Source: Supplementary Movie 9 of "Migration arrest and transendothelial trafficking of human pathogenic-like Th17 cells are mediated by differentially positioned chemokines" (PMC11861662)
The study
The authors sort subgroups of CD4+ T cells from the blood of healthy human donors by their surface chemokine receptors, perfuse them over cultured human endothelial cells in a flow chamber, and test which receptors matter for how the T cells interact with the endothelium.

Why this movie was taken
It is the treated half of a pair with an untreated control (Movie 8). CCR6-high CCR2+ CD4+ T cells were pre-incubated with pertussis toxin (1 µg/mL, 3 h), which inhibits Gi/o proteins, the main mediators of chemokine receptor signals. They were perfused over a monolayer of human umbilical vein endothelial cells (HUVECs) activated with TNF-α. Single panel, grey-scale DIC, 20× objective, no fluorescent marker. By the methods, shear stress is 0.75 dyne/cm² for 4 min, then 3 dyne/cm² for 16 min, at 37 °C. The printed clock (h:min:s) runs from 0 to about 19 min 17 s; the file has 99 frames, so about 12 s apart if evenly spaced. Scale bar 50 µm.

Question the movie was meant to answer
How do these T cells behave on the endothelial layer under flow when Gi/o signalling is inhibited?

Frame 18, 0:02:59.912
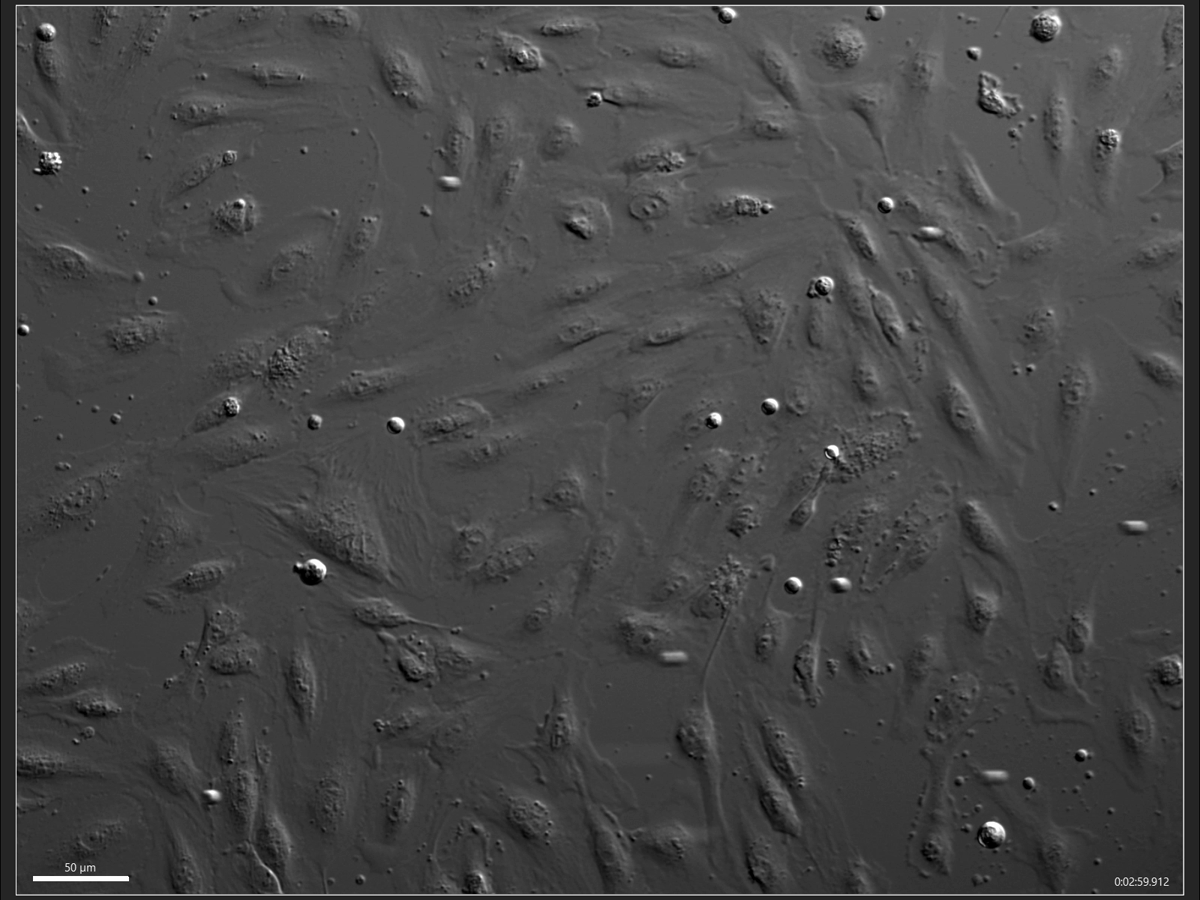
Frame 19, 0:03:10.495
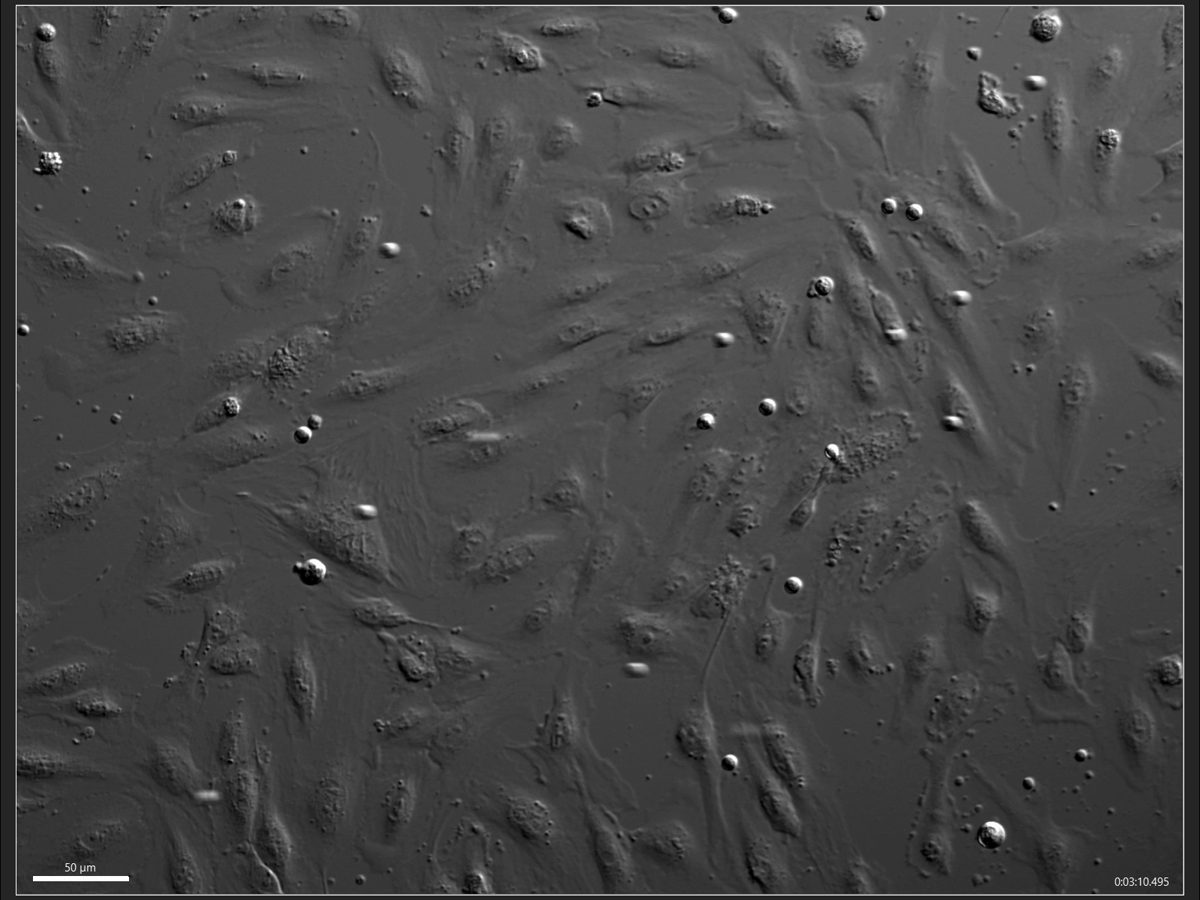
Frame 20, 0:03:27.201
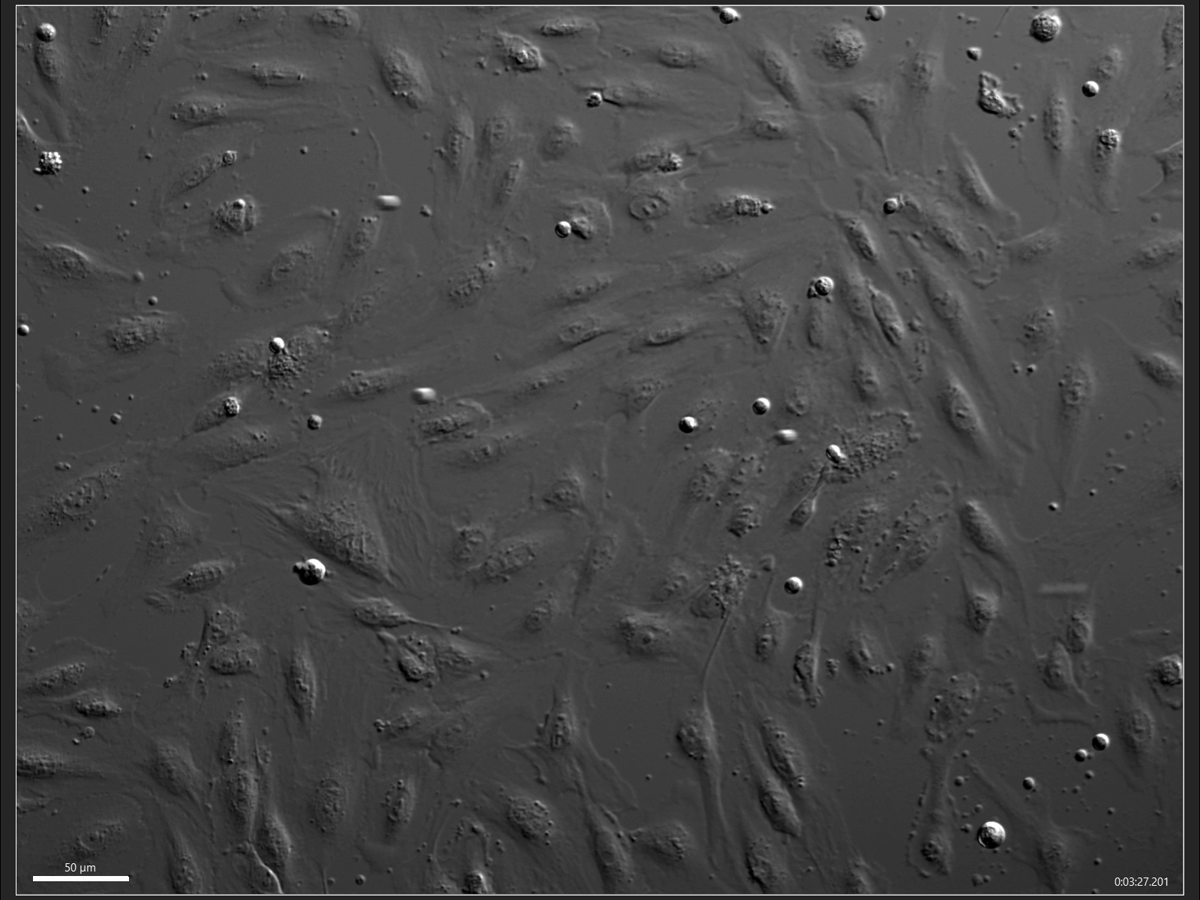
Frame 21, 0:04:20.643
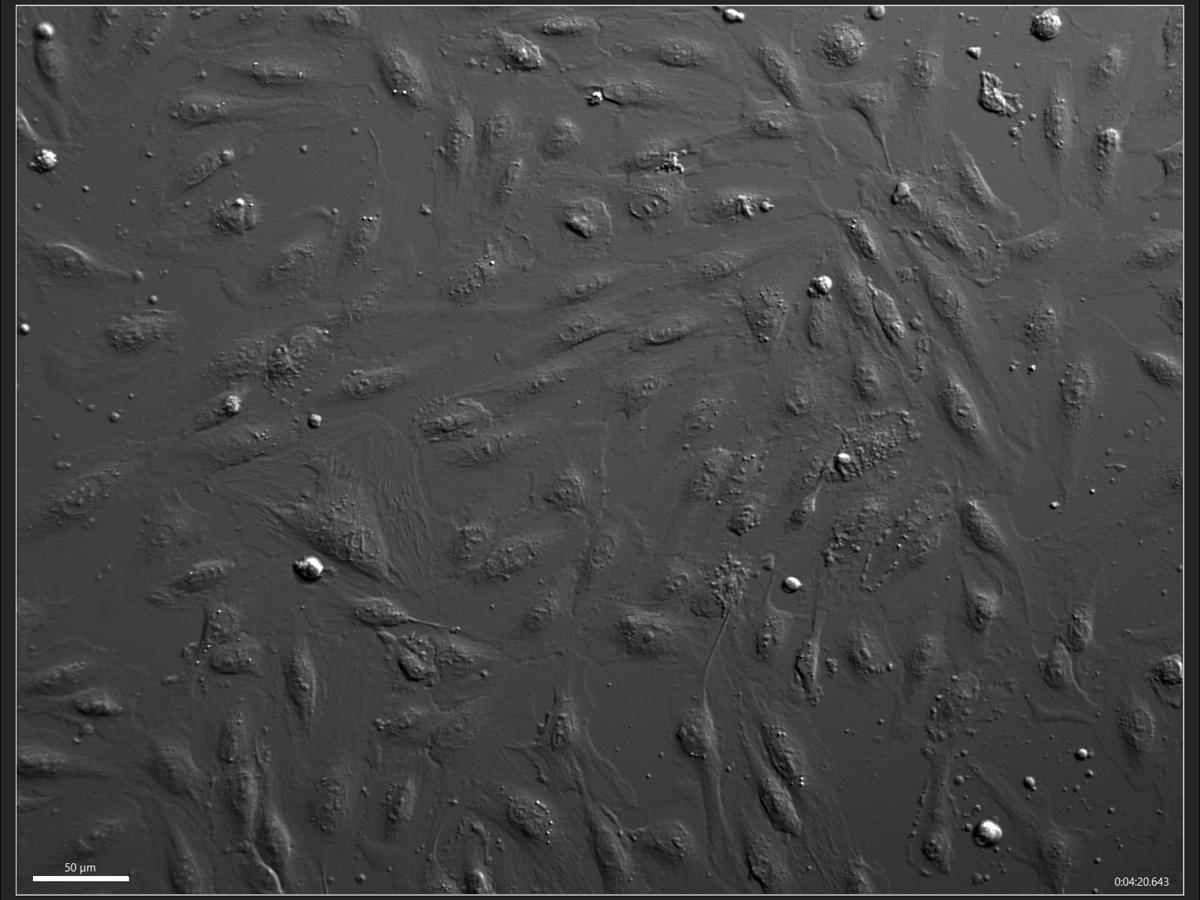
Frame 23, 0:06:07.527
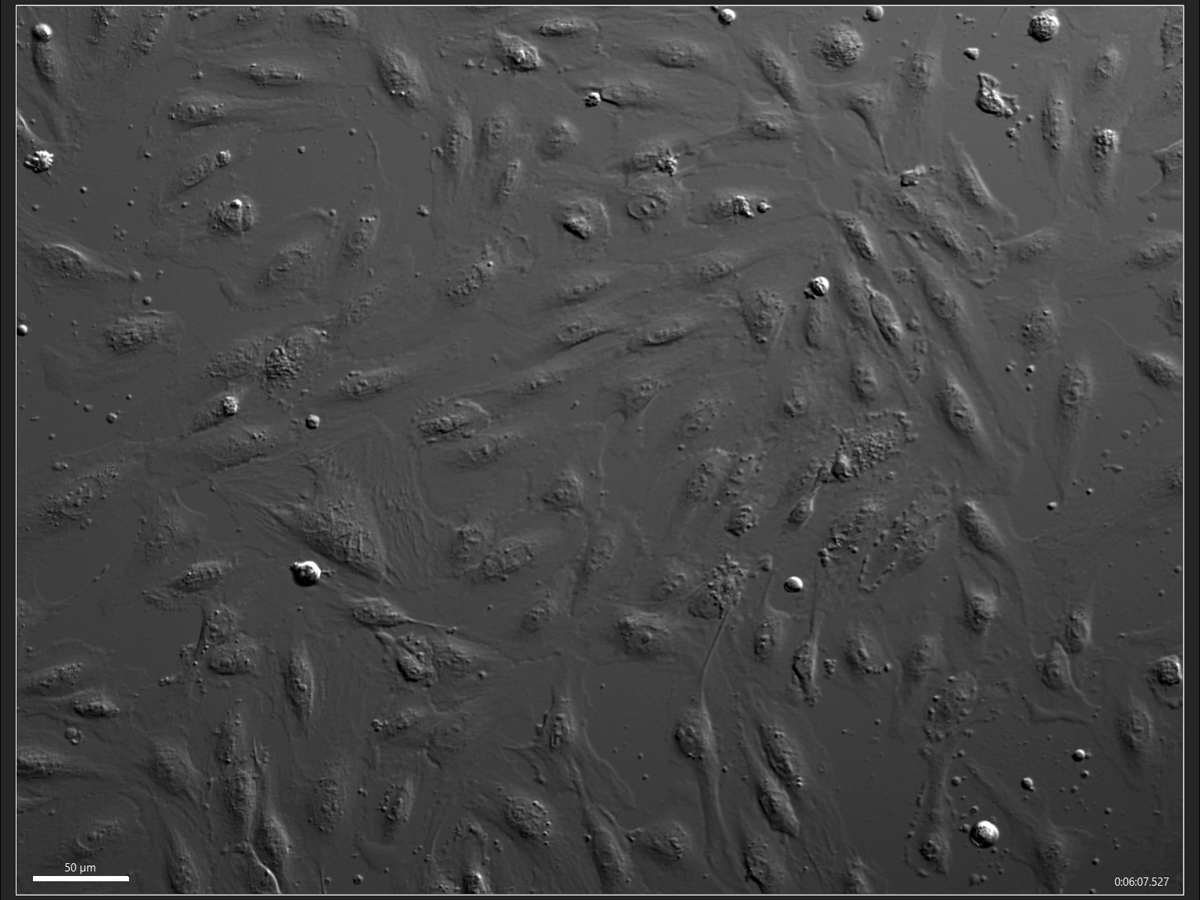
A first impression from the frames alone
A captured T cell loses its relief on one endothelial cell while a dark crease sharpens beside it. Seen: the cell is bright and round at 3:00, stretched at 3:27 and slightly further onto the granular cell at 4:20. It is low and dull by 6:07, and a triangular body with a sharp dark line persists to the end. Inference: possible readings are extreme spreading, entry under or through this endothelial cell, uptake by it, or T-cell detachment with local endothelial contraction. If the T cell went through or was engulfed, it would be the only transmigration-like event in the movie and would occur with Gi inhibited. Related work on human CD8α+ memory-phenotype T cells reports loss of transmigration with the toxin (PMC5869018), so an exception would matter.

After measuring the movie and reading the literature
One toxin-treated T cell probably enters the endothelium
One of three firmly stuck pertussis-toxin-treated T cells flattens, dims and stays merged with the blood-vessel cell layer, probably a crossing or partial crossing of the kind the paper's own graph plots once although its text says crossing was completely blocked.

What cannot be tested comes first. Single-plane DIC without dyes cannot show whether this T cell lies above, within or beneath the endothelium, by what route it went, or whether the toxin fully acted on it. Claims below concern one cell of three arrested in one movie.

T cells that cross endothelium lose their bright relief, and the authors score transmigration by this 'stepwise darkening'. In Movie 9 Gi signals were blocked, and the text says transmigration was completely blocked.

Seen: the first reader's observation holds. A bright T cell lands at 3:00, moves onto the narrow end of a granular endothelial cell by 4:20, then dims from 180 (clipped) through 122, 96 and 81 at 5:14, 6:07 and 7:01, rebounds to about 100, and settles at 57-83 after 13 min, against 48-55 before arrival. The body is continuous throughout, and the file's rewind supplied extra time points. A straight dark crease borders the dull body from about 7:38; it is clipped to black, so 'sharpens' is by eye. Drift is small and a neighbour stays bright.

Control: in Movie 8 one untreated cell passes through nearly the same stages, ending as a dull triangle with a dark crease. About 5 of 19 T-cell tracks there end or stay dull by eye. In Movie 7 the one arrested toxin-treated cell does not.

Against: the toxin-treated crawler in Movie 9 dims to 90-99 for about two minutes and recovers, as do two Movie 8 tracks. Only the target's persistence, over 12 minutes, sets it apart. It does not travel on beneath the monolayer as the matched control cell does. My Movie 8 count is far below the plotted 14-21 transmigrated cells per field, so the authors score more loosely or plotted another field.

Inferred: complete or stalled transmigration, about 65%; lasting luminal spreading is the main rival, then uptake by the endothelial cell. Detachment is practically excluded.

Exception? To the paper's wording, yes if this reading is right; to its data, no. Fig. 4b plots one toxin-treated donor of this subset with about one transmigrated cell and 33% of arrested cells. One of three here matches, though looser scoring could also take the crawler. The source data could settle it and were not readable. The nearest related paper, PMC5869018, reports that toxin 'eliminated' transmigration of CD8α+ cells and left a resistant part of arrest.

Incomplete toxin action in one cell would suffice as a cause, untested here. What remains is small: 'completely blocked' overstates Fig. 4b, and the representative movie may show the exception.

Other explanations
Lasting luminal spreading or wedging at the edge of the granular cell, about 22%. For: the cell stays put, and the crawler shows that a cell can flatten and recover. Against: over 12 min without recovery, and likeness to the Movie 8 sequence. 
Stalled or partial diapedesis: counted inside the best explanation; cannot be separated. For: slow, with little later displacement. 
Uptake by a vacuolated endothelial cell, about 9%. For: host granular before arrival. Against: no vacuole ring seen; DIC cannot exclude it. 
Detachment plus endothelial contraction, about 2%. Against: body continuous through f20-27 and the replay frames. 
T-cell death in place, about 2%. The lower arrested cell turns ragged; the target does not. 
Focus, drift or splice artefact: rejected.

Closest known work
Nearest: PMC11861662 (source, opened): same cells, toxin and chamber; plots one such event. Nothing general is left as new beyond tying a visible cell to that point, and that tie is inferred. 
PMC5869018 (opened, passages): human CD8α+ memory/MAIT cells, near-identical assay; toxin 'eliminated TEM' and left about half of arrest; DIC darkening was backed by confocal there. Differs: CD8α+ cells, and no toxin exception in the text read; its Fig. 4A was not viewed. It cites Shulman et al. 2011 on toxin-resistant arrest (not opened). 
PMC9582530 (searched inside): TCR-driven TEM; no toxin passages returned, not a match.

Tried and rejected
Moving-window tracking of the target: lost it after f31, replaced by a fixed box. Crease depth: clipped at black. Whole-field difference images for counting in Movie 9: cluttered by endothelial change, so arrested cells were counted by eye. Automatic detection and tracking in Movie 8: 29 detections, of which 8 are endothelial features and 2 are duplicates, leaving 19 T-cell tracks; some tracks jump to a neighbour (#8, #16) or are lost (#15), so fates were read by eye. Lasting dulling by eye: #1, #6 (late), #10, #15, #17; #8 unclear. Brightness dip alone as a transmigration score: rejected, because cells recover. Movie 7 arrested cell: keeps a raised dark body with a flat lobe. Searches for toxin-resistant T-cell transmigration found no direct precedent.

